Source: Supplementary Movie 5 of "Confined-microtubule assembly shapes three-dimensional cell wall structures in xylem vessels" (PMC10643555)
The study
The authors ask how the plant microtubule-associated proteins MAP70-5 and MAP70-1 act during pit formation in Arabidopsis metaxylem vessels. Alongside work in plants, they use purified components to test what MAP70-5 does to microtubules.

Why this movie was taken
It is the control, without MAP70-5, for a cell-free gliding assay; a companion movie has GFP-MAP70-5 added. There are no cells. Taxol-stabilised microtubules containing ATTO565-labelled tubulin (the paper describes porcine brain tubulin) lie on glass carrying GFP-kinesin-1 (human motor fragment) held by antibodies; ATP is supplied to power the motors. Single panel, greyscale: bright lines are ATTO565-microtubules; the kinesin is not shown. TIRF microscopy, 25 °C. One image every 5 s, 67 frames, so about 5.5 min if every acquired image is included; no clock is printed. Scale bar 10 µm.

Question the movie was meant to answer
How do microtubules move on the kinesin surface, and what shapes and arrangements do they take, when MAP70-5 is absent?

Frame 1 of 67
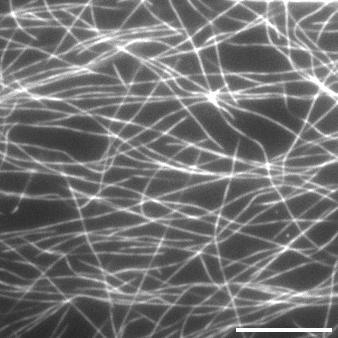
Surface-bound kinesin-1 and stabilised microtubules make up this stripped-down motility system. Each motor is held to the glass by an antibody, hydrolyses ATP and steps toward a microtubule's plus end; because the motor cannot move, the filament is pushed along with its minus end leading. Taxol suppresses growth and shrinkage, so changes in a filament's position or curvature should mainly reflect motor forces, anchoring and collisions. Without MAP70-5, the movie sets the baseline for how motors and crowding alone bend and arrange microtubules.

The microtubules already form a dense, crossing network close to the glass, many of them longer than 10 µm. Most are straight or gently curved, as expected of stiff polymers, although a few bend more sharply, probably where motors push against a pinned or obstructed stretch. Many share a rough side-to-side orientation and some lie in brighter parallel groups, while others cross at steep angles. This partial alignment could come from flow during loading or from earlier gliding collisions. Several filaments converge on very bright foci, which may be small clumps or simply overlaps; brightness alone cannot show crosslinking. Open, microtubule-poor gaps remain between them. One frame cannot show whether the filaments are gliding, or in which direction each one points.

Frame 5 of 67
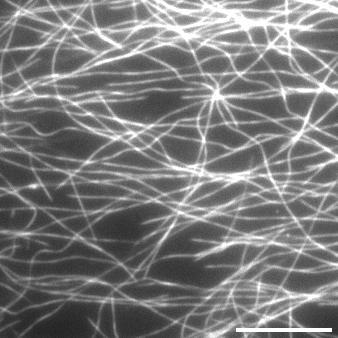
Kinesin-1 is actively propelling the microtubules, and the network has been largely rearranged within about 20 s. In the central region, the trailing ends of several filaments retreat by about 3.5-4 µm every 5 s. That is roughly 0.7-0.8 µm/s, typical of kinesin-1 with ample ATP, and too coherent a movement along each filament's own axis to be diffusion. Some filaments withdraw sideways together while a steep one glides past them toward the lower edge, so they travel in different directions, each set by its own polarity. As trailing ends leave, a microtubule-poor gap opens, while filaments crowd into bright, tangled bands near the upper edge.

Moving filaments commonly cross others, so contact does not necessarily stop or align them. A few hook or undulate, probably where a leading tip is deflected or pinned while motors behind keep pushing. The star-like focus stays in the same neighbourhood while its arms change, but its centre creeps by about 0.4 µm in these 20 s, whereas a small speck stuck to the glass does not. It is therefore more likely a point that many filaments cross than a clump held by the surface, although a loosely attached clump remains possible.

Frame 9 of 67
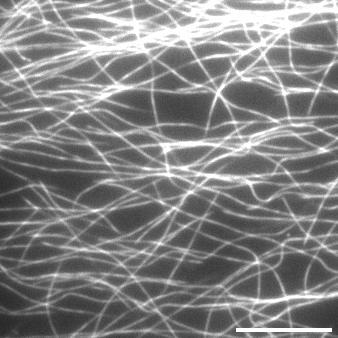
Kinesin-1 keeps driving the microtubules at a similar pace: one long, steep filament right of centre slides out along its own length, its trailing end moving about 4-4.5 µm in the last 5 s. This traffic remakes the array. Filaments glide into the gap in the lower centre while new gaps open beneath the upper band, so the spaces are transient.

The upper band thickens and lengthens as more filaments run alongside one another, whereas the bright central bundle thins and other parallel groups form nearby. Crowding and shallow collisions probably align filaments here without any added crosslinker, although overlap alone could account for some of the brightness. Below the central bundle, a tight curve recurs in nearly the same place before deepening into a U, perhaps because motors hold a filament's body along the path its tip took.

The star-like focus has shed most of its arms and is now a simpler crossing that goes on creeping slowly, as expected if it was only a point shared by passing filaments.

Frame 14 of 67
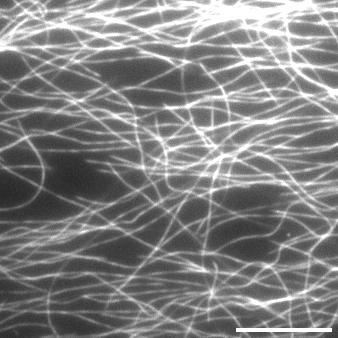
Kinesin-1 keeps the array in constant turnover, and no bundle proves permanent. The left and central parts of the upper band fray into separately running, crossing filaments, leaving its brightest part toward the right, while the bright horizontal group at the centre disperses and filaments fill the gaps above it. Without MAP70-5, then, alignment seems to last only while neighbouring filaments share a path, which argues against strong attachment between them.

On the left a new gap opens as several trailing ends withdraw rightward, about 4 µm in the last 5 s, so motor speed is unchanged. Beside it, a smooth arc of roughly 4 µm radius appears within about 10 s and stays in place while a filament end emerges from its upper limb, so a microtubule is evidently being led through a turn that sends it back on itself. In other kinesin-1 assays gliding paths keep their direction over 0.1-0.5 mm (PMC8866476), so thermal wandering of the tip alone should seldom turn a filament this tightly; a faulty motor, hidden obstacle or lattice defect probably steered it.

The earlier U has gone as its filament moved on, suggesting the bend was a temporary path.

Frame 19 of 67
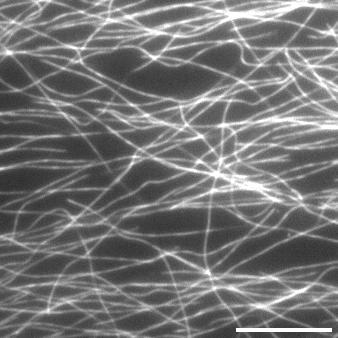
Kinesin-1 keeps sorting microtubules into temporary shared tracks: the upper right band thins as filaments leave it, while others converge at the centre into a bright oblique bundle. With no MAP70-5 present, such alignment can come and go through gliding and crowding, although overlap may account for part of the brightness.

The arc on the left outlasts any one microtubule's use of it. One filament slides out of its upper end along a steeper path and is gone; a second then draws its lower trailing end around the same curve, about 4 µm in 5 s, and leaves at the left edge. The bend therefore stays on the surface instead of moving along as a fixed filament shape, as expected if motors hold each body along the path taken by its tip, and more than one filament can share it. Fresh tips then glide rightward into the gap beside it, while a steep filament's trailing end descends from the upper central gap. Both cover about 4 µm in the last 5 s, so motor drive has not slowed.

A sharp S-bend at upper right recurs in place for at least 5 s, probably motors tracing a deflected tip's path, though brief pinning and buckling remain possible.

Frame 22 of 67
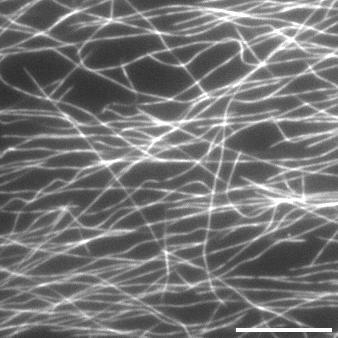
Kinesin-1 keeps pulling temporary bundles apart. The oblique central bundle loses its left part as trailing ends withdraw rightward, and its brightest stretch now lies nearer the right edge. Just above it, a fan of filaments converges on one point for about 10 s, then disperses and leaves a new gap. Meanwhile other filaments gather along a shared diagonal at upper right. This again fits crowding rather than stable attachment.

A long, steep microtubule on the left shows how weak a barrier crossing is: it now runs almost straight for more than 20 µm through many horizontal filaments. Its visible front has moved on by roughly 10 µm over 15-20 s, but that end is dim and merges with other filaments, so the rate is only approximate. Motors probably grip enough of its length to carry it over each crossing; the dimness may mean that its front rides slightly above the glass.

The S-bend at upper right has now held its shape for at least 20 s. A pinned tip driven from behind should buckle further, so successive segments following one curved track seems likelier, although a stalled filament remains possible.

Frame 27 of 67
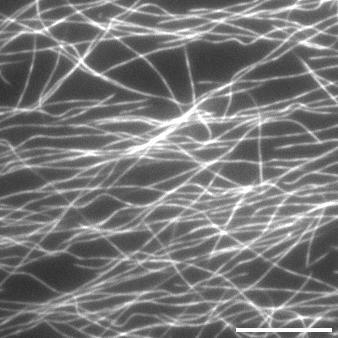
Kinesin-1 continues to gather and scatter microtubules at the same time. The bright bundle near the right edge spreads into separate filaments, while a new oblique bundle intensifies at the centre over the last 15 s as filaments converge on it, some arriving from the gap above. Because no MAP70-5 is present, shared tracks and crowding are enough to build such a bundle, though stacked or crossing filaments may add to its brightness.

To the right of that bundle, a microtubule climbs out of the old one and turns leftward through an arc of roughly 3-4 µm radius. Its body follows for about 10 s, then its trailing end withdraws up the curve by about 4.5 µm in 5 s. Motors can therefore bend a stiff filament tightly without slowing it noticeably.

The upper-right S-bend lasts until only a short hooked end remains, then vanishes, leaving a gap. This strengthens the reading that one filament threaded through a fixed curved path, and weakens the stalled-filament alternative.

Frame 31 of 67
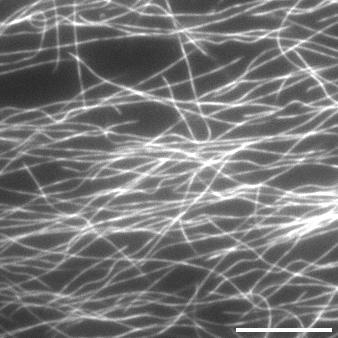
Kinesin-1 has taken apart the central oblique bundle within about 20 s: its filaments leave along separate paths, and only crossings and loose, nearly parallel filaments remain. Meanwhile microtubules converge into a new bright bundle at the right edge, already fraying at its left end. Without MAP70-5, bundling therefore remains a passing result of traffic and crowding, although overlap may add to the brightness.

Trailing ends of a steep filament above the centre and another on the left each advance about 4 µm in the last 5 s, so motor drive is unchanged. Gaps enlarge at upper left as filaments depart.

Tight curves also persist in place. Below the central gap, a hook that first formed about 35 s ago stays put while the steep microtubule beyond it extends to the upper edge, and a long wavy body feeds in from the left, suggesting that successive segments thread through one bend. The steep filament above the centre also runs into the base of this hook, so more than one microtubule may be using it. Another arc of roughly 1.5-2 µm radius recurs at lower right for at least 10 s. Closely spaced motors probably hold each body to its tip's path, though a different filament could be following the same curve.

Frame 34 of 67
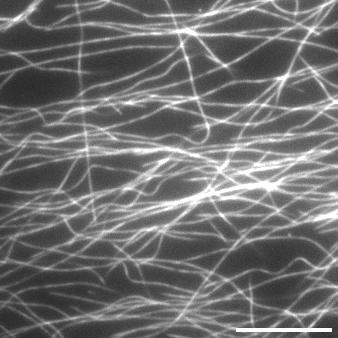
Kinesin-1 moves the site of bundling again within 15 s. The bundle at the right edge drains as trailing ends withdraw rightward, several by about 4 µm in the last 5 s, while other filaments pile into a new bright bundle right of centre. It begins as a short bright stretch and lengthens leftward over about 10 s. Without MAP70-5, this again fits converging traffic, with overlap adding to the brightness.

On the left, a steep microtubule's tip advances about 12 µm across the dense horizontal filaments, staying nearly straight at roughly 0.8 µm/s, so even crowded crossings scarcely impede it.

At upper left, a filament coils through a loop of only about 1 µm radius; its tail shortens into the loop, which is gone 5 s later. Motor drive can therefore hold very tight curvature briefly without trapping the filament permanently. The hook below the central gap keeps its place. The steep filament that met its base has gone, which leaves the long wavy body entering from the left in plain view; this supports threading, though a stalled segment is not excluded.

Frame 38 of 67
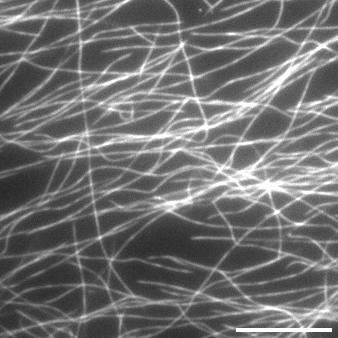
Kinesin-1 strips apart the bundle right of centre mostly in the last 5 s: its left half breaks into separate filaments and a microtubule-poor gap widens beneath it. One trailing end beside this gap withdraws about 3.5 µm in those 5 s, so motor speed is little changed. Over the last 10 s other microtubules gather into a diagonal bundle at upper right, again without MAP70-5.

A bright star-like focus at the old bundle's right end stays put for 20 s while its arms change. A surface-held clump could do this, as could repeated crossing at one spot.

Just below the centre, a wavy bend also holds its place for 20 s, time enough for a filament to glide about 15 µm. Motors are therefore probably threading one long body along its tip's path. The hook below the central gap persists too, but crowding now hides its left side. At upper left, a loop tightens to under 1 µm radius, perhaps where a tip was deflected or pinned.

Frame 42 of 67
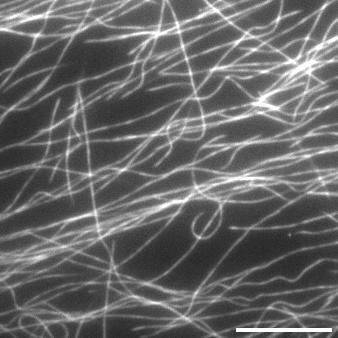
Kinesin-1 breaks up one gathering point while filling another. The star-like focus fades over 10 s and then disappears as its filaments leave, so repeated crossing explains it better than a surface-held clump. The diagonal bundle at upper right tightens where filaments converge, then splits, with trailing ends in its lower part withdrawing about 4 µm in the last 5 s. Other microtubules align in a long oblique band above the lower central gap, still without MAP70-5.

The long, steep filament on the left slides downward at about 0.7 µm/s, its trailing end opening space behind it. In the last 5 s a filament forms a loop of about 1.5 µm radius in the sparsely filled lower gap. Crowding is therefore probably not required for tight bending; a surface obstacle or faulty motor could deflect a tip.

The hook below the upper central gap has now lasted about 90 s. At full speed, threading would need roughly 65 µm of microtubule, so one freely gliding filament looks less certain than I suggested; slowing, stalling or successive filaments are possible.

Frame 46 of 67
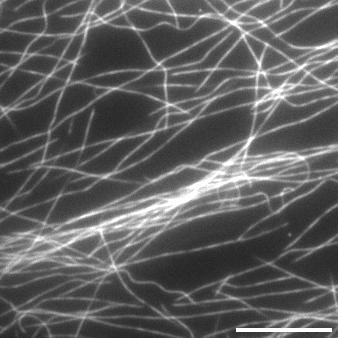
Kinesin-1 is now feeding microtubules into the oblique band faster than they leave, so over 20 s it grows into one of the movie's densest bundles while gaps widen on both sides. Crowding without MAP70-5 can evidently go this far, although stacked filaments may add to the brightness and it is too early to call the bundle stable. At its right end one microtubule turns back through an arc of about 1.5 µm radius, held for 10 s. Such U-turns would place oppositely directed filaments side by side, so alignment here need not mean shared polarity.

The old hook empties within 5 s, and its filament's trailing end then withdraws upward by about 3.5 µm every 5 s. That weakens the stalling I suggested and favours threading, by a very long filament or several in succession. The lower-gap loop also disappears within 5 s, so it was no lasting trap. The long, steep filament on the left still descends at nearly 0.8 µm/s, straight into the thickening bundle.

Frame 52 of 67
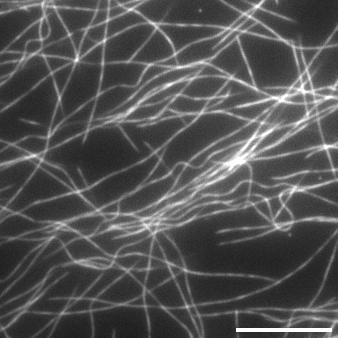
Kinesin-1 unravels even the densest bundle, settling my question about its stability. Over 30 s the oblique band loosens, brightens again near its middle, then loses most of its left half during the last 10 s as filaments separate into wavy, crossing strands. Its bright remnant now leads into a steeper fan toward the upper right. Without MAP70-5, gliding traffic can therefore renew a bundle for tens of seconds, but nothing visibly locks it together. Another loose oblique group assembles above the centre while a gap opens at upper right.

The U-turn at the band's right end empties within 10 s, but a loop of roughly 1 µm radius recurs beside the bright junction and only a partial arc is left. Lower right, a contorted path persists for about 20 s; threading or a pinned, buckling tip could produce it. Two steep microtubules nearby climb across the array, one trailing end advancing about 3.5 µm in the last 5 s, so motor drive remains strong.

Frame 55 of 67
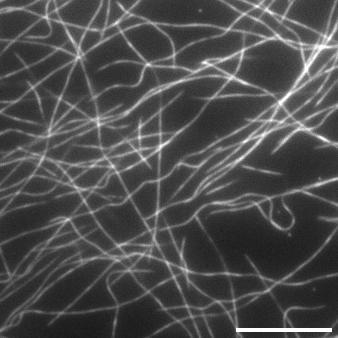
Kinesin-1 drains the last dense part of the oblique band and carries its filaments toward the upper right. The bright junction opens into separate parallel strands within 5 s; their trailing ends then withdraw along the diagonal, one by about 4 µm in the last 5 s, and a narrow bright bundle gathers near the right edge. The looser group above the centre also thins to a few filaments. Without MAP70-5, neighbours still separate readily at full motor speed, arguing against strong attachment.

Meanwhile crossing microtubules fill the gap on the left, and the lower-right gap widens as filaments leave it. The surface as a whole has been thinning: the visible microtubule length is now nearly 30% below its level about two minutes ago. Single filaments remain as distinct as before, so this is fewer microtubules in view rather than bleaching.

The contorted path at lower right simplifies into a clean U of roughly 1.2 µm radius, in place for about 35 s in all. A wavy kink just below the centre has also kept its position for about 35 s, while another filament crosses it. A pinned tip driven from behind should tangle further, so the simplification favours threading along a fixed track, although a locally held segment remains possible.

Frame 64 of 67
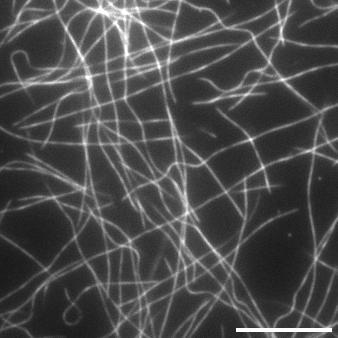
Kinesin-1 has undone the array's shared orientation. On the right, the parallel strands funnel into a narrow bundle within 15-20 s, then thin to a few crossing filaments as the rest leave. Steep filaments multiply through the centre until they make up just over half of the length there, against about a third 45 s earlier; over the whole field no direction now dominates. The surface reached its sparsest about 30 s ago, with roughly a third less microtubule length than at mid-movie, and has begun to refill. Over the last 15 s or so many steep filaments converge on a growing bright cluster at the upper edge, which crowding or overlap can explain. A short filament on the right climbs about 3.5 µm in the last 5 s, both ends moving together, so motor drive persists.

The lower-right U empties within about 20 s as a trailing end withdraws around it, supporting threading over pinning. A loop of about 1 µm radius in the lower centre lasts 15-20 s. At lower left pinning does show itself: a leading tip stays put for 10 s while motors push in about 3.5 µm of body behind it every 5 s, first folding it into a U and then closing a loop. The kink below the centre has lasted about 80 s, enough for nearly 60 µm of gliding, so successive filaments may share that track, although a slowed segment is possible.

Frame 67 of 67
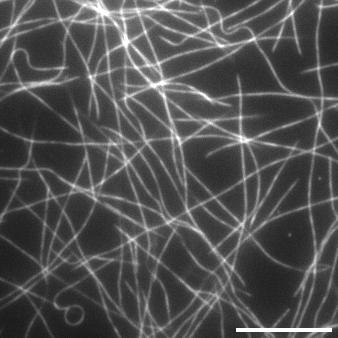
Kinesin-1 ends the movie as it began, driving microtubules at an almost unchanged pace: right of centre, one steep filament's tip climbs about 11 µm in 15 s, roughly 0.7 µm/s, through a busy crossing. The cluster at the upper edge thins and spreads into an oblique stream, so this gathering is temporary too.

The long-lived kink below the centre finally empties, as a trailing end withdraws through it by about 3 µm in the last 5 s. That favours threading over a permanent snag. At upper right, however, an S-bend deepens over 15 s; local compression probably buckles that body, so filaments do not always keep strictly to their tips' paths. The loop at lower left, formed by buckling behind a held tip, has opened into a ring of about 1 µm radius. The freed leading end glides away toward the upper right while the trailing end is drawn into the ring, so the filament is passing through one turn rather than circling endlessly. Brief pinning can thus set a tight bend that motors afterwards thread.

Without MAP70-5, then, microtubules mostly glide past one another as long, gently curved filaments. Bundles and tight bends form, but nearly all those followed dissolved within about a minute and a half.

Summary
Surface-held kinesin-1 uses ATP to push stabilised microtubules across the glass, presumably minus end first. Motor drive held at roughly 0.7-0.8 µm/s from the first 20 s to the end at about 330 s. The microtubules began as a dense, mostly side-to-side network. They crossed one another with little hindrance and gathered into bundles that later came apart: near the upper edge early on, at the centre by 90 s, right of centre at 165 s. The densest, an oblique band, peaked around 225 s and had largely drained by 270 s. Meanwhile the surface thinned: visible microtubule length fell by about a third between 150 and 285 s, then partly recovered. Steep filaments became common in the centre, and by 330 s the array crossed at many angles with no prevailing direction. Most filaments stayed straight or gently curved. Hooks, U-turns and loops of about 1-4 µm radius also formed, some keeping their place for up to about a minute and a half; most emptied as trailing ends followed them out, as expected if each body threads along its tip's path. At least one loop instead began by buckling behind a tip that stayed put for 10 s.

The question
Without MAP70-5, microtubules glide continuously along their own lengths, in many directions, usually crossing without stopping. They are mainly long and straight or gently curved, arranged as a changing network with temporary bundles and occasional hooks, loops and a late ring. The movie answers this clearly for movement and general arrangement: frames 5, 34 and 67 show gliding and crossing, while frames 46-55 show the densest bundle form and disperse. It answers only partly for bundling and individual shapes, because overlap adds brightness, filaments are hard to follow through crowds, and polarity is unmarked. In the companion movie with GFP-MAP70-5, thick bundles and strongly curved filaments are present from the start and one hooked bundle keeps its place for more than two minutes, unlike any bundle here; that field is sparser, so a comparison at matched density is still needed.

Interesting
1. Tight curves stay in place while microtubules pass through, and at least two filaments used the same arc early on (frames 14-17). Closely spaced motors may guide bodies along deflected tips' paths; threading is fairly likely. One trigger can be seen: in frames 62-64 a tip stalls while motors feed body in behind it until a loop of about 1 µm radius closes, and the filament then threads out. What held the tip is unknown. Speckle-labelled microtubules and varied kinesin density would test this.

2. Dense bundles form without an added crosslinker (frame 46), perhaps from crowding and shallow collisions. I am confident they are temporary, but unsure that neighbours interact; the U-turn beside the band hints at mixed polarity. Polarity-marked microtubules at several densities, with depletants or weak crosslinkers as comparisons, would help.

3. The array loses its shared orientation as it thins (frames 31 and 61). Steep microtubules rise from about a fifth to about half of the visible length, and the alignment fades to almost none, rather than turning into a new dominant direction. Single filaments stay equally distinct, so the thinning is a loss from view, not bleaching. Sparser traffic may leave fewer aligning collisions, but uneven exchange with neighbouring areas, detachment and fading of alignment by flow during loading could also contribute. Wider fields, filament counts and repeats without flow would separate these.

